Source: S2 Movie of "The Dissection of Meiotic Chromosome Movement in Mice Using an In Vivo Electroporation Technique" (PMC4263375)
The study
The authors electroporate DNA into the testes of live mice so that spermatocytes make fluorescent proteins, then film the cells to study chromosome and nuclear dynamics in meiotic prophase I and the part played by the cytoskeleton.

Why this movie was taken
It is the drug-treated partner of an untreated movie (S1 Movie). It shows a wild type spermatocyte (pachytene stage according to the matching figure; mouse about 20 days old) in medium with 5 µM nocodazole, which destabilises microtubules. Green is both GFP-TRF1 (telomeres, seen as foci) and GFP-SCP3 (chromosome axes, seen as lines). Blue is Hoechst 33342 (DNA); the most intensely stained regions are pericentromeric heterochromatin. Single panel, one frame every 30 s for 3.5 min (8 frames), cells attached to the dish, 33°C. Stacks of 7–12 sections 1 µm apart were acquired; how they were combined for the movie is not stated. No scale bar or clock is printed.

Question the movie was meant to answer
With nocodazole present, do telomeres, chromosomes and the nucleus as a whole move over these minutes, and if so, how?

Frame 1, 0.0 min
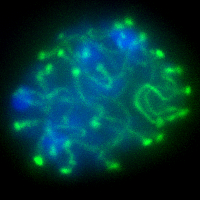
This is the nucleus of a mouse spermatocyte in meiotic prophase I, when homologous chromosomes are paired along protein axes and anchored by their ends to the nuclear envelope. GFP-SCP3 marks the axes as lines and GFP-TRF1 the telomeres as foci; they share one channel, so shape alone separates them. From other work, SUN1 and KASH5 span the envelope and couple telomeres to cytoplasmic dynein, which walks on microtubules and drags chromosome ends along the envelope. These movements help homologues pair and probably help resolve entanglements. Nocodazole removes the tracks, so the movie asks which movements of telomeres, chromosomes or the whole nucleus survive without them. Neither microtubules nor the envelope is labelled, so the drug's effect must be inferred from motion.

At this moment the telomeres are spread around the nuclear rim rather than gathered into a bouquet, and long axes run inward from several of them, as expected at pachytene. The foci over the interior may be ends attached to the upper or lower envelope. Pericentromeric heterochromatin from several chromosomes is probably pooled in the few Hoechst-dense clusters, some with telomeres alongside, which fits mouse centromeres lying close to one chromosome end. One strongly labelled axis bends into a hook. Attachment looks intact; whether anything moves needs later frames.

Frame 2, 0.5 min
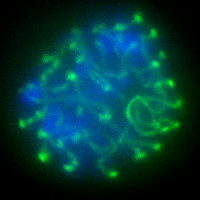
The nucleus tilts as well as turns in these 30 seconds. Its rim turns only about 4° clockwise: telomeres on the right move down and inward, those at the top move right, and the left heterochromatin cluster moves up. Interior telomeres do not follow. In the upper half they move down, mostly also left, while two in the lower half move up and right, by 6–10% of the nuclear width. Opposite streams like these would arise if the two groups sit on opposite faces of the envelope and the nucleus rolls about an axis lying close to the image plane, by an estimated 20–25°.

The heterochromatin fits this. One mass now adjoins the upper rim cluster, while another patch lies lower, among the telomeres that moved down. The outline also becomes rounder, and a rigid roll explains this step least well, so some deformation or local movement is likely. The hooked axis travels with its neighbouring telomeres and largely keeps its shape, so it appears carried along rather than pulled by one end.

Motion therefore continues in nocodazole, but its driver is unclear. Passive rolling of the cell, actomyosin forces or residual microtubules are all possible; without a marker for the cell boundary, nuclear and whole-cell rotation cannot be separated.

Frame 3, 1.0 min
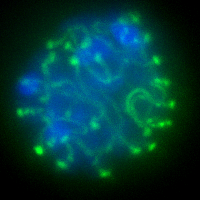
The nucleus rocks back: most of the tilt of the previous 30 seconds is undone. Upper-half telomeres rise by nearly a tenth of the nuclear width, while two below the centre move left and slightly down, each group reversing its earlier direction. The interior again resembles its arrangement at the start, with a compact heterochromatin mass at the upper rim, a separate patch further inside and a looped axis ending in a telomere beside that patch. The estimated return is about 20°, nearly the reverse of the first roll.

The flat turn is not undone. Telomeres along the lower rim move left and those on the left move up with their heterochromatin, adding roughly 2° clockwise, while ends on the right rim shift mainly inward as the whole nucleus shifts slightly up and to the left. The motion thus combines a rocking tilt with a slow in-plane drift.

The hooked axis keeps its arch while its limbs rearrange slightly, which tilt or flexing could produce. A reversible, shared swing looks more like rocking of the nucleus or cell than like separate chromosome journeys. No telomere makes a clear dash away from all its neighbours, which is compatible with lost dynein-driven pulling but does not prove it.

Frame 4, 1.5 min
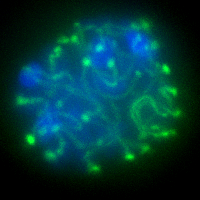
The nucleus makes its clearest coordinated turn so far, roughly 8° clockwise in 30 seconds. Telomeres on the right rim move down again, those on the lower rim left, those on the left up and the upper ones right, together with their heterochromatin. The inward shift on the right at 1.0 min was therefore brief. The hooked axis rides along with its arch preserved.

A flat turn still does not account for the interior: telomeres there move farther than it predicts, with the excess down and right in the upper half but up and left in the lower half. A roll about a tilted axis would do this if the two groups lie on opposite faces of the envelope. It could also explain why two telomeres shift across the inner heterochromatin patch and a faint focus to its right sharpens. The broader, flatter outline suggests some deformation too.

Such shared motion needs no separate pull on each telomere. It favours force on the whole nucleus or cell, though actomyosin, passive rolling and residual microtubules remain possible.

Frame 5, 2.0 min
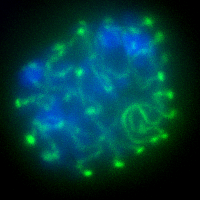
The nucleus tilts again, by an estimated 20°, with only about 2° of flat turn. Telomeres on the rim beside the hooked axis and along the lower rim continue clockwise, while those on the left rim and their heterochromatin barely advance.

The interior moves in the same sense as at 0.5 min. At least two upper-half telomeres move down and left; a third, at the end of the looped axis, probably follows but dims. Two in the lower half move up and right. One heterochromatin mass moves outward to adjoin the upper rim cluster, leaving a Hoechst-poor space, while a fainter patch lies lower, near the telomeres that moved down. This re-creates the 0.5 min arrangement on a nucleus now turned some 13° further clockwise. Opposite envelope faces carried in opposite directions by a roll would explain it, and its recurrence points to rocking between two tilts rather than steady rotation.

The hooked axis shifts inward slightly farther than its neighbouring rim telomeres. Its arch stays about as wide, but one limb turns back inward and a second strand shows inside it, so its projection changes. Tilt is the simplest reason, though bending and local chromosome movement in nocodazole remain possible.

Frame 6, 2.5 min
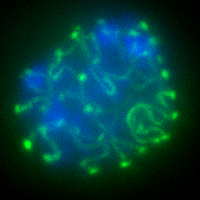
The nucleus stays tilted and reverses its flat turn slightly, by about 2°. Telomeres along the lower rim move right, those on the upper left move left and down, and the left heterochromatin moves down with its neighbours, all counterclockwise. This is the first backward in-plane step, and it adds to the back-and-forth tilting already seen. An attached cell swaying, elastic recoil or fluctuating actomyosin force could each reverse in this way; residual microtubules are not excluded.

The swing is not flat. Right-rim telomeres shift mostly outward and the upper-left ones partly inward. Interior telomeres continue down and right in the upper half and slightly up and left in the lower half, consistent with opposite envelope faces rolling past each other by roughly another 10°. The nucleus therefore goes further into the tilt it adopted at 2.0 min. Telomeres on average shift less than in any earlier interval.

The hooked axis moves back outward, somewhat farther than the nearby rim telomeres. Its arch opens only slightly, and the inner strand remains in view beside its limb. No telomere clearly breaks away from its neighbours.

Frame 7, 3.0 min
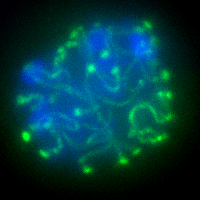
The nucleus rocks back out of its tilt and turns clockwise again by about 2–3°. The estimated tilt change is roughly 16°, and the interior returns to much the same arrangement as at 1.5 min. Telomeres on the left rim move up with their heterochromatin, those along the lower rim mostly left and the upper-right one slightly right. On the right rim, several ends mainly shift inward.

Interior structures move farther, in coherent groups. In the upper half, a bright telomere and two neighbours move up and right together, by roughly 7–8% of the nuclear width, with a heterochromatin patch travelling alongside. The other upper heterochromatin mass moves the opposite way, left and down from its rim partner, so the two masses approach each other. Below, two telomeres and the lower-left heterochromatin move left. Opposite envelope faces rolling past each other would produce these streams, and some deformation may add to them.

The hooked axis keeps its arch, and one limb again appears to reach a rim telomere, as it did at 1.0 and 1.5 min, so this view belongs to that tilt. Grouped, repeatable motion favours force on the whole nucleus or cell over separate pulling of individual telomeres, without identifying the motor.

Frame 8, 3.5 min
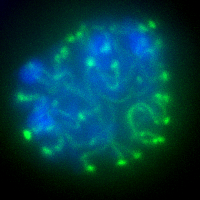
The nucleus is at its quietest: telomeres move on average only 2–3% of the nuclear width, and the arrangement of axes and heterochromatin is largely preserved. A small clockwise turn of about 2° continues, with telomeres on the left rim moving up, the upper-right pair right and several right-rim ends down. The tilt changes by only an estimated 7°.

The lower rim does not follow the turn exactly: ends to the left move right and inward while their neighbours move slightly down, narrowing a gap between them, so slight deformation is possible. Inside, three upper telomeres rise almost in parallel, one coming to overlie heterochromatin, and two lower ones move down and right. These small streams again fit opposite faces rolling past each other, in the same sense as the return at 1.0 min. The axis below one rising telomere lengthens slightly, through tilt or stretching.

The hooked axis keeps its arch, but a gap now separates its limb from the rim telomere; the contact suggested at 3.0 min was probably overlap.

Movement thus persists in nocodazole but is intermittent, and mostly shared among neighbours. That favours whole-nucleus or whole-cell forces, but neither the motor nor complete microtubule loss is shown.

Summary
In this spermatocyte, GFP-SCP3 axes carry the paired chromosomes and GFP-TRF1 telomeres mark their ends, which are spread around the nuclear periphery. From other work, SUN1 or SUN2 with KASH5 links telomeres through the envelope to dynein on microtubules [PMC10071310]; nocodazole should remove those tracks.

The nucleus did not become still. Two movements ran together. In the plane of view, rim telomeres and heterochromatin drifted clockwise by roughly 15–17° from 0 to 2.0 min, half of it in the step to 1.5 min, then turned back about 2° at 2.5 min and forward by 2–3° at each of the last two steps. Out of the plane, the nucleus rocked: it tilted by an estimated 20° or more at 0.5 min, returned at 1.0 min, tilted again at 2.0 and 2.5 min and returned at 3.0 min. Interior telomeres in the upper and lower halves therefore streamed in opposite directions, as expected on opposite envelope faces, and nearly regained earlier arrangements. The last interval was the quietest. A brightly labelled hooked axis was carried along. No telomere clearly escaped its neighbours.

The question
The movie answers largely yes: telomeres, axes and heterochromatin all move in nocodazole, and mostly as one body. A single rigid nucleus that turns and tilts accounts for most of the followed telomere motion, leaving differences of about 2% of the nuclear width, largest between 0.0 and 0.5 min, where the outline also changed shape.

Independent telomere pulling is not evident, but 30 s sampling and uncertain depth could hide brief or local movements. In the untreated partner (S1 Movie), also sampled every 30 s, axes and telomeres rearrange so much that successive frames match poorly after a flat turn and shift. That suggests more movement there, but it is one cell against one, and a larger tilt could contribute. Without a cell boundary, nuclear rotation cannot be separated from whole-cell motion. Microtubule loss and the remaining driver are not shown here.

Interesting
1. Rocking: the tilt reverses repeatedly, and the reversals are fairly certain; their cause is not. Elastic tethering, fluctuating actomyosin or a swaying cell could produce them. In the study's other movies, a second nocodazole cell (S10) also swings back and forth and a cytochalasin D cell (S11) keeps moving, whereas a cell given both drugs (S12) is nearly still. That hints that actin drives what nocodazole leaves, but these are single cells and cell health is unknown. Untreated spermatocytes in cultured tubules also "wiggle" [PMC6096571], so rocking need not be a drug effect. Plasma-membrane and envelope markers with tubulin staining would separate nuclear from cell motion.

2. Heterochromatin contacts: an upper mass adjoins the rim cluster at 0.5 and 2.0 min and lies apart at 0.0, 1.0, 1.5, 3.0 and 3.5 min. Because the contacts come and go with the tilt, overlap of masses at different depths is likelier than real association. Fast 3D imaging with a centromere marker would test it.

3. The hooked axis: it lies in a Hoechst-poor area. Its arch keeps nearly the same width, but an inner strand and one limb change appearance, with similar views recurring at similar tilts, so projection is the likeliest cause and bending is unproven. Its brightness and setting could suggest sex chromosomes, but that is a guess. 3D axis tracing would test bending; γH2AX and SYCP1 staining afterwards would test identity.

